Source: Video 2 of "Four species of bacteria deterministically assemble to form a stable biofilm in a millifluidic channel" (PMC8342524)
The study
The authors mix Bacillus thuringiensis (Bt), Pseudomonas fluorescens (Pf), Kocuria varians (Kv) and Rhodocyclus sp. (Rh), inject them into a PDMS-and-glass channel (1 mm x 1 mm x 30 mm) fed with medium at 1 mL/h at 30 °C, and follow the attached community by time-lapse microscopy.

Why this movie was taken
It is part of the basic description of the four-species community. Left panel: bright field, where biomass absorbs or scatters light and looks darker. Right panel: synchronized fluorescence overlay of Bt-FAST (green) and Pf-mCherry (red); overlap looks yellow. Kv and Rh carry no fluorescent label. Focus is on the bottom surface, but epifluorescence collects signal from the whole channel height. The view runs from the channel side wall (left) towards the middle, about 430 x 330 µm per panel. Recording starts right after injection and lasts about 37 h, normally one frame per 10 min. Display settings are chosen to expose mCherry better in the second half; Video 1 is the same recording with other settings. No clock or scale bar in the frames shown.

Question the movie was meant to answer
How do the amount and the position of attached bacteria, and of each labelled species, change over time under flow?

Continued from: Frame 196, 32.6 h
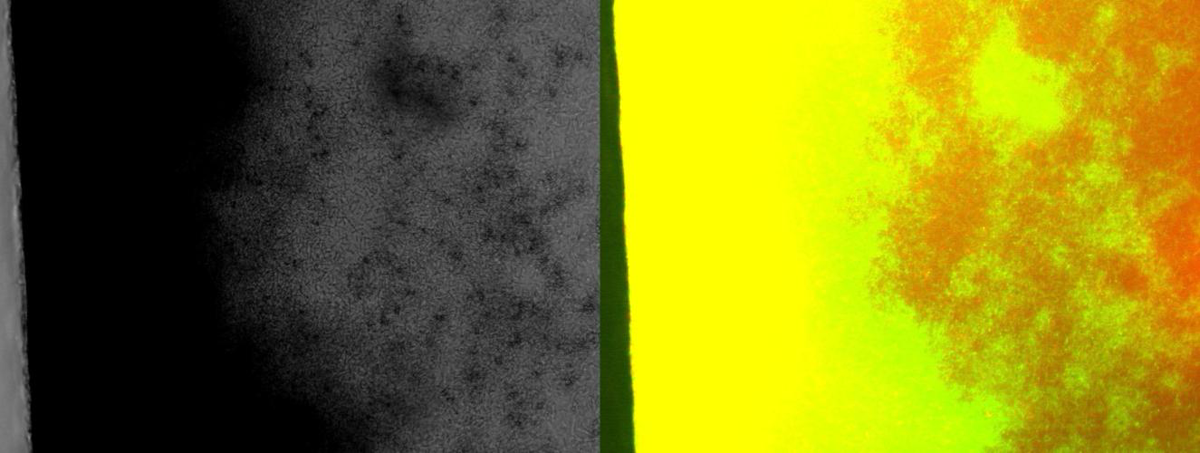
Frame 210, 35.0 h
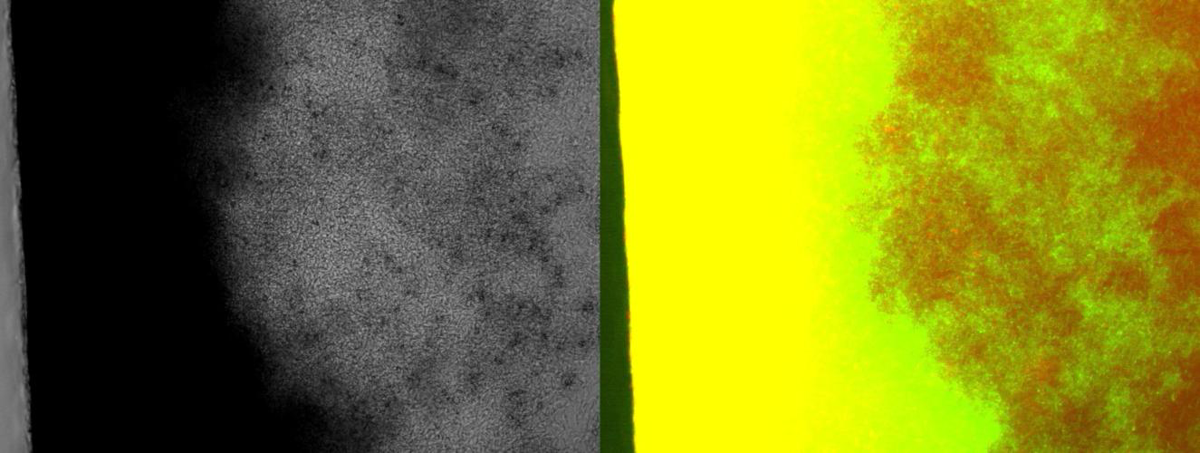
Pf now declines in the middle while the anchored Bt network holds, so the balance there shifts back toward Bt. Beneath brief passages, diffuse Pf-mCherry weakens by about a fifth between 32.6 and 34.3 h, then levels off. The area beside the wall band also transmits more light, so overhead Pf biomass is probably thinning through erosion or dispersal; bleaching or lower expression could contribute. Sharp Pf grains stand out in places, perhaps attached cells unmasked as the haze fades. Bt-FAST connects some patches, but part of Bt's apparent spread is simply weaker Pf overlap.

Traffic overhead is heavy. The Bt-rich aggregate gives way at 32.8 h to a wide Pf-rich veil over the middle that is gone ten minutes later; a Bt patch and faint absorption persist near the aggregate's site. A small Bt-rich mass touches the channel middle at 34.2 h and is gone by 34.3 h. At 34.8 h a larger mixed mass, rich in Pf as well as Bt, shades much of the middle toward one end, and by 35.0 h it too has left. The clusters beneath keep their pattern each time, so arrivals remain mostly transient.

The wall band's opaque zone stops widening and recedes by up to 25–30 µm in places, so loss now slightly exceeds growth and capture there, although saturation hides its composition.

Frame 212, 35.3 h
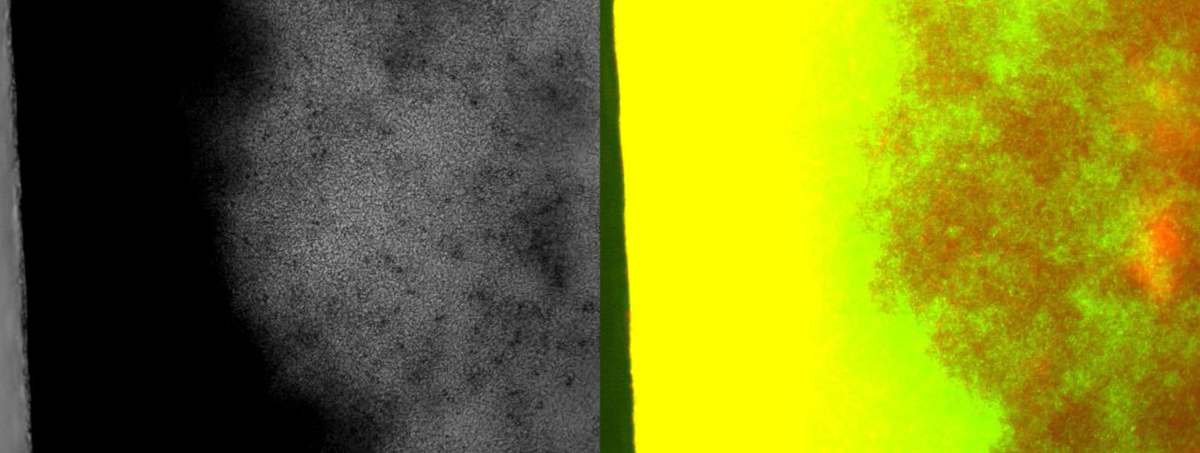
Transport, not growth, dominates this interval: a Bt-rich mass sweeps over the middle and leaves within 20 minutes, followed by Pf-rich biomass. At 35.2 h diffuse Bt-FAST floods the zone beyond the wall band, but bright-field absorption rises mainly in a neighbouring area toward one end. The mass was therefore probably moving between the two exposures, or was thin and out of focus; a fluorogen pulse would not explain its patchy shape or the added absorption.

By 35.3 h that veil is gone. A compact Pf-rich aggregate, roughly 70 µm long, appears toward the channel middle, where absorption also increases, so this is real biomass. Local division could not build it in ten minutes; it was probably carried in or folded over from nearby.

Beneath, a small ring of Bt and many light-absorbing clusters keep their places. Bt-FAST between them is partly redistributed, fading in one patch and filling Pf-rich ones, so loose upper cells were probably rearranged. The wall band is essentially unchanged.

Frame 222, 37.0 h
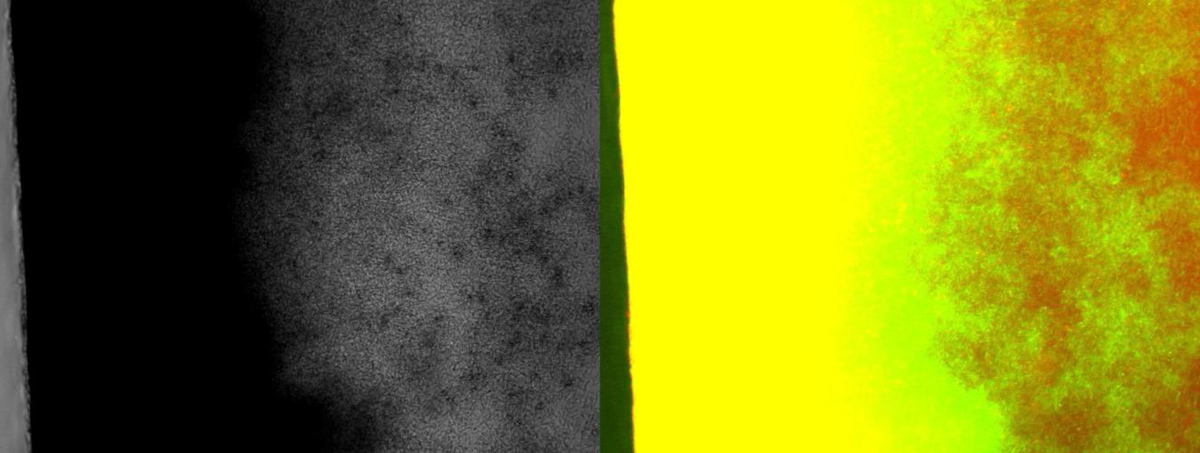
The wall band resumes its inward growth, so its recession by 35.0 h was only a pause. Its opaque zone gains about 15–30 µm along the band, reaching roughly 155–180 µm, and the strong Bt-FAST margin advances about 40–45 µm along most of it but only about 10 µm at one end. The advance builds over more than an hour, fitting growth and capture in sheltered flow better than one arriving mass. A looser Bt-rich fringe with raised absorption spreads farther until about 36.8 h, then partly retreats by 37.0 h, re-exposing Pf-mCherry; shear probably thinned or shifted its soft edge. The band edge thus advances and recedes by turns, as expected where gain and loss nearly balance.

The Pf-rich aggregate is gone by 35.5 h, another transient passage. Pf-mCherry stays strong farthest from the wall. The small Bt ring and the light-absorbing clusters hold their places, many of them on the sites of the unlabelled, probably Kv, founders present at the start.

Over 37 h, early Bt settlement becomes a thick mixed wall band beside a thinner, patchy community, with Pf rising later. Total gain is clear, but the unlabelled species' share remains unknown.

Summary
Cells persist in this flow only by attaching; growth, capture and shear then decide what accumulates. Scattered Bt rods multiply, gather by about 2 h in stars around unlabelled, probably Kv, founders, and cover the bottom by 4.7 h. Pf starts as about a hundred scattered cells, grows into separate clusters, lines the side wall by 9.4 h and becomes diffuse across the field, levelling off near 11.5 h, while Bt-FAST fades near the wall until about 13 h. Bt-FAST then recovers and forms a thick band along the side wall by 22.6 h, probably because low shear retains daughters and captured cells. Bt and Pf signals overlap there by 27.3 h. Toward the middle, a thinner community of anchored clusters persists with Pf-mCherry between them. Large masses pass at 14.7–15.6, 26.1–28.5, 31.3, 32.8, 34.8 and 35.2 h, mostly without settling, while the bottom pattern holds. The band's opaque zone reaches about 140 µm at 24.8 h, shrinks to 60–95 µm by 26.8 h, regrows, recedes slightly by 35.0 h and ends near 155–180 µm. Pf-mCherry weakens in the middle between 32.6 and 34.3 h.

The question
The movie answers partly. Attached biomass rises overall but unevenly, from isolated cells (0.0 h) to a carpet (4.7 h), then an opaque side-wall zone that widens between about 17 and 25 h, thins abruptly and regrows. Bt leads early, fades, then returns in the wall band and middle clusters. Pf is present from the start and becomes prominent later, along the wall, between clusters and overlapping Bt in the band. The 14.7, 26.1 and 28.0 h frames show that transported biomass can temporarily dominate the signal, so these peaks do not measure attached growth. Saturation, fluorogen supply, mCherry maturation and light from all heights prevent reliable species amounts or vertical positions. Kv and Rh remain unmeasured.

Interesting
First, the small light-absorbing clusters that hold their places to 37.0 h sit on unlabelled dots already attached at 0.0 h, which Bt surrounds by 2.2 h. They are probably Kv, since the same study describes Bt asters on Kv clusters. They stay small, although Kv grown alone forms large packets that burst from about 15 h. The relative B. cereus suppresses Kv with thiocillin (PMC8650569); whether this Bt does so is a guess. Species-specific FISH, a Kv-free mixture and stepped shear would test content, need and adhesion.

Second, the aggregate at 15.4–15.6 h creeps hundreds to thousands of times slower than the mean flow, then speeds up. It may slip on stretching matrix tethers. The motion is clear, the mechanism a guess. Faster imaging with a matrix stain, and enzymes that digest DNA, protein or polysaccharide, could identify the tether.

Third, Bt-FAST fades from 9.4 to about 13 h as Pf-mCherry rises and levels off, then recovers. In the Bt-only channel of Video 5 the signal climbs through those hours, so the fade may need the other species, though one channel is weak evidence. Oxygen depletion has been proposed for such peaks in this community (PMC9307998); Pf competition is another option. The signal change is clear, the cause uncertain. Oxygen sensing, extra fluorogen, viability stains and mixtures without Pf would separate them.

